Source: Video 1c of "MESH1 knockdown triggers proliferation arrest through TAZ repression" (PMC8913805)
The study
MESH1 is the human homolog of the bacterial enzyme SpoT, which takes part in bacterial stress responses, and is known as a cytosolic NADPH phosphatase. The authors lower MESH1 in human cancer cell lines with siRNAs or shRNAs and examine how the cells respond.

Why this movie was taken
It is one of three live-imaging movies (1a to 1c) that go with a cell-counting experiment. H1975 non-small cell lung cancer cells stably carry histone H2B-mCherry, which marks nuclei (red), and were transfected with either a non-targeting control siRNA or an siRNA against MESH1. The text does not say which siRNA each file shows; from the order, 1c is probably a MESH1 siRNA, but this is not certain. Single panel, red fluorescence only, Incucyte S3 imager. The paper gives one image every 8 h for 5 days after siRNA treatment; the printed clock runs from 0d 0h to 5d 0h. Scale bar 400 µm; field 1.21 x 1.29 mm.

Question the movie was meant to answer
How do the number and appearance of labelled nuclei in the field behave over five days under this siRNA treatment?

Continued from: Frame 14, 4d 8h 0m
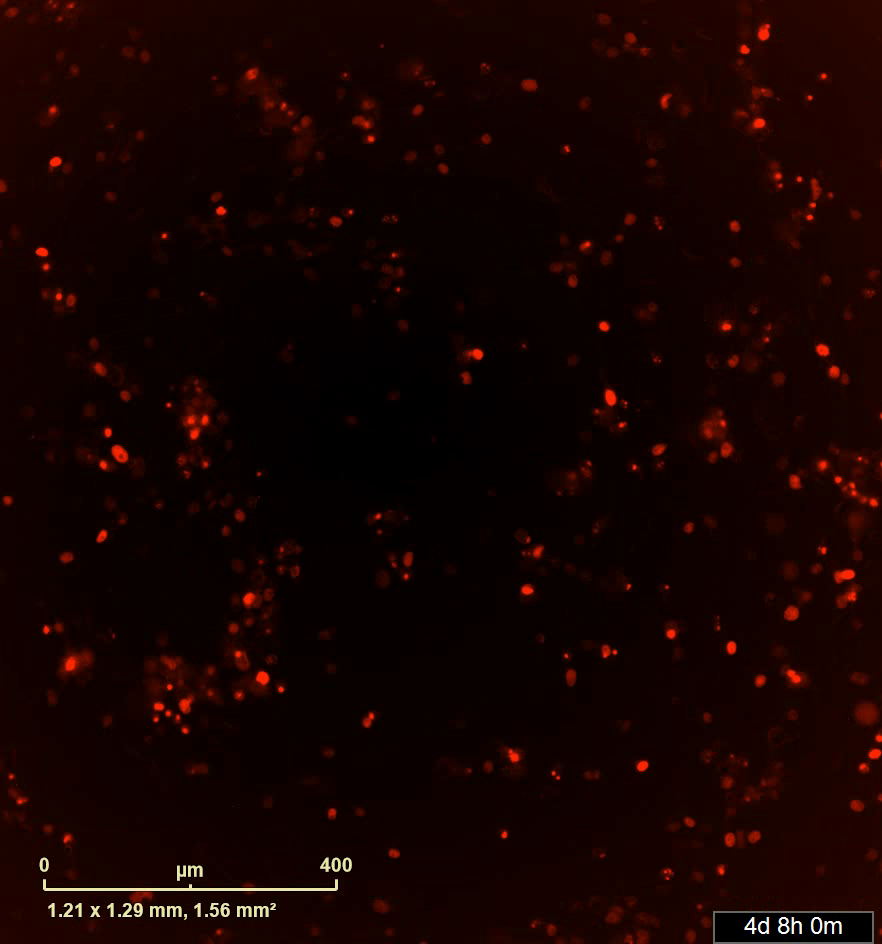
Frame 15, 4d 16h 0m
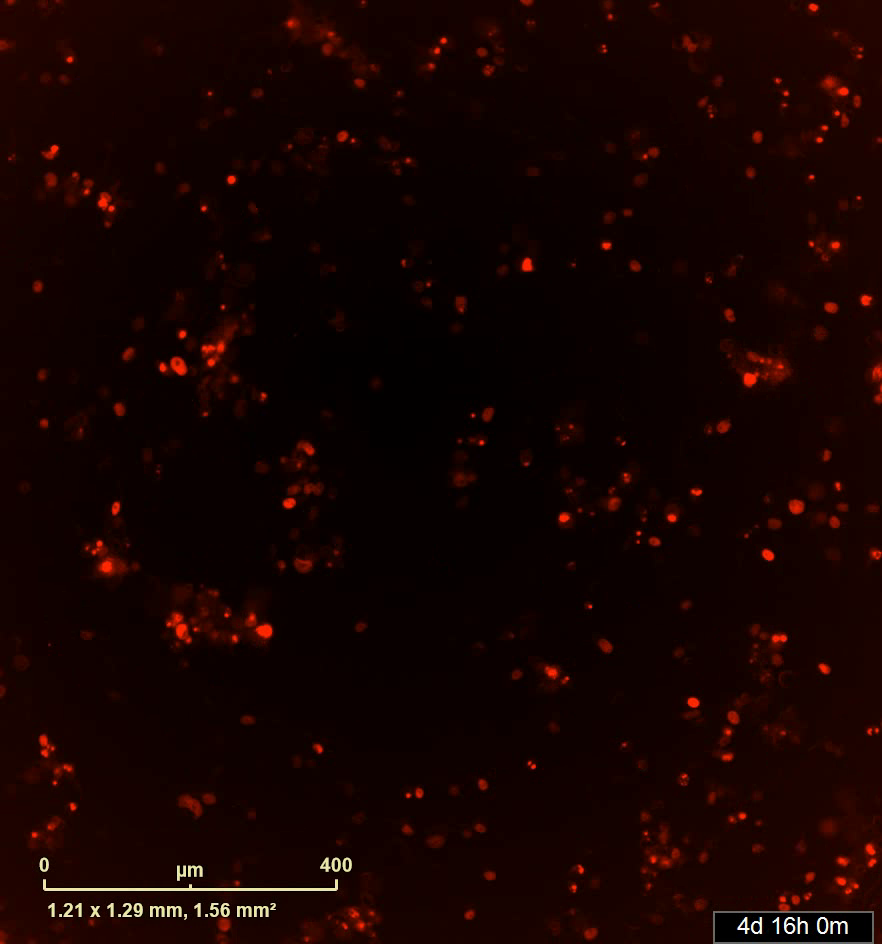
The H1975 survivors show no net growth at 4d 16h, with about 380 labelled bodies in view and no clear separating chromosome sets. Damaged material and neighbouring cells lie close together at lower left, where the granular cluster now forms a compact band, with a very bright body at its edge that is probably one that lay apart at 4d 8h. The cells may be crawling together, or rounding up as dying cells and debris stick together. Few faint nuclei remain between the left-hand groups, from migration, detachment or a focus change.

On the right, a hazy streak of granules beside one dense body lies near where the diffuse patch seen at 4d 8h should be once the field shift is allowed for. It is therefore more likely the loosening remains of the old rosette than the bright nuclei of that side newly breaking up, though the match is tentative.

One very bright cell on the left keeps a smooth oval nucleus with a dark centre, probably a nucleolus excluding H2B-mCherry. That looks like interphase, so very bright bodies are not all condensed chromatin. Patchy death with little renewal fits MESH1 loss but cannot identify the siRNA.

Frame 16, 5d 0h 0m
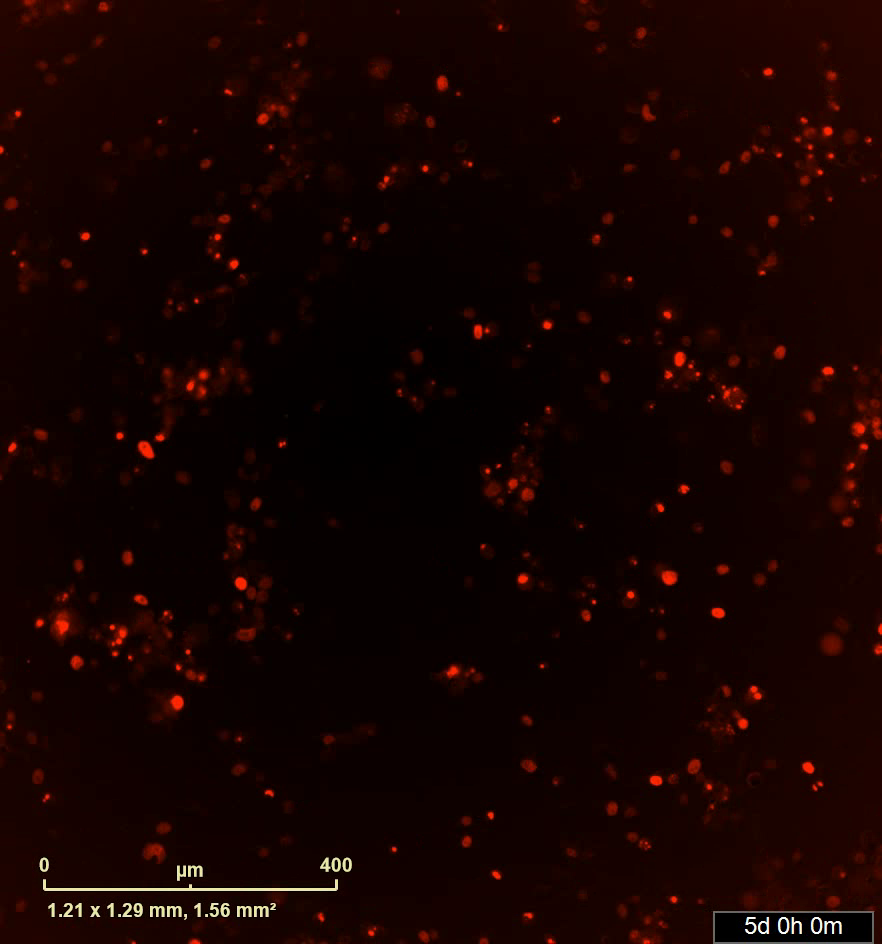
The H1975 population ends day five still motile but with its early growth partly undone: about 390 labelled bodies are in view, 1.7 times the start, and those of nuclear size number only about a third more than at the start, after roughly doubling by day two to three. Bodies under 11 µm now make up about a fifth, so much of what remains in excess is small chromatin bodies rather than whole nuclei, fitting fragments, shrunken dying nuclei or micronuclei. Most substrate remains bare.

At lower left, the compact band has loosened into scattered small H2B-mCherry bodies, and the very bright body at its edge now stands apart; living cells may be separating, or loosely attached apoptotic remains drifting. Near the centre, a tighter group of bright and granular bodies has appeared, probably by movement. On the right, a granular rosette about 27 µm wide lies near where the streak should be and may be its remains, fitting apoptotic breakup or micronucleation.

Neighbouring cells survive: the bright oval nucleus keeps its smooth outline and probable nucleolus. Tiny bright pairs could be daughters or fragments; none is clearly anaphase. MESH1 loss remains a good fit, through arrest plus attrition, but chromatin alone cannot identify the siRNA, the mechanism or the death pathway.

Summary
H1975 cells grow by balancing division against death and detachment, and H2B-mCherry reports this through their chromatin. At 0d 0h, roughly 230 mostly smooth interphase nuclei lay in sparse islands. The cells divided and spread, with likely separating chromosome sets at 8 h and 2d 8h, and labelled bodies rose to about 375 by 1d 8h and 460 by 2d 8h, about double. The population then held at 440–470 until 4d 0h before falling to about 380–390. Meanwhile small bodies under 11 µm rose from almost none to a fifth of the total, and granular clusters became conspicuous. From 4d 0h I saw no convincing anaphase. At 5d 0h, small bright bodies lay among smooth, surviving nuclei, and much substrate stayed bare.

The delay would fit siRNA needing time to deplete MESH1 protein. MESH1 consumes NADPH, so its loss should spare NADPH rather than starve cells of it. In RCC4 kidney cancer cells, MESH1 knockdown represses DNA-replication and cell-cycle genes, including CDK2, E2F1 and RRM2, and activates the integrated stress response (PMC8298397). A similar arrest could operate here, but nuclei alone cannot show it.

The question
Nuclear number rose, doubled by 2d 8h, stayed level to 4d 0h and then fell slightly, ending near 1.7 times the start, or about 1.4 times for bodies of nuclear size. The late fall is partly seen in the area followed throughout, so the shifting field does not explain all of it. Nuclei changed from mostly smooth ovals to a mixture of smooth nuclei, granular clusters and small bright bodies, without a wave of death clearing the field. The companion movies give context: counted the same way, nuclei rise about sevenfold in 1a, which fills the field, and a little over threefold in 1b, where they stay smooth and large. From order and growth, 1a is probably the control and 1b and 1c probably two MESH1 siRNAs, but the text does not say. Fragments mimic nuclei, faint nuclei are missed, and 8 h intervals miss most mitoses, so counts are estimates from one field each. The pattern suits slowed proliferation with attrition, but the movie does not by itself establish cause.

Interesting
1. A giant nucleus probably formed a metaphase plate at 1d 0h. A granular body about 34 µm wide at 1d 8h may be the same cell, and a rosette of that size persisted from 2d 0h to 3d 16h, loosened by 4d 0h and may survive as a granular patch to the end. It could be a micronucleated cell after failed mitosis, or attached apoptotic remains. Confidence is moderate for persistence, low for identity and lineage. Imaging every 5–10 minutes, with lamin staining and caspase-3/7 and membrane-permeability dyes, would test this.

2. Another giant nucleus stayed smooth to 3d 0h, became irregular at 3d 8h and was probably a smaller, intensely bright clump by 3d 16h. That looks like chromatin condensing in a dying cell. Confidence is moderate. Membrane-permeability and DNA dyes at short intervals would separate death from an abnormal mitosis.

3. The two slow-growing movies differ: 1b holds mostly large, smooth nuclei, whereas 1c accumulates small bodies. If both are MESH1 siRNAs, arrest may be the shared effect and the extra attrition may reflect deeper knockdown, off-target effects or starting conditions. Confidence is moderate for the difference, low for its cause. MESH1 protein levels in each arm and rescue with a resistant MESH1 cDNA would decide.

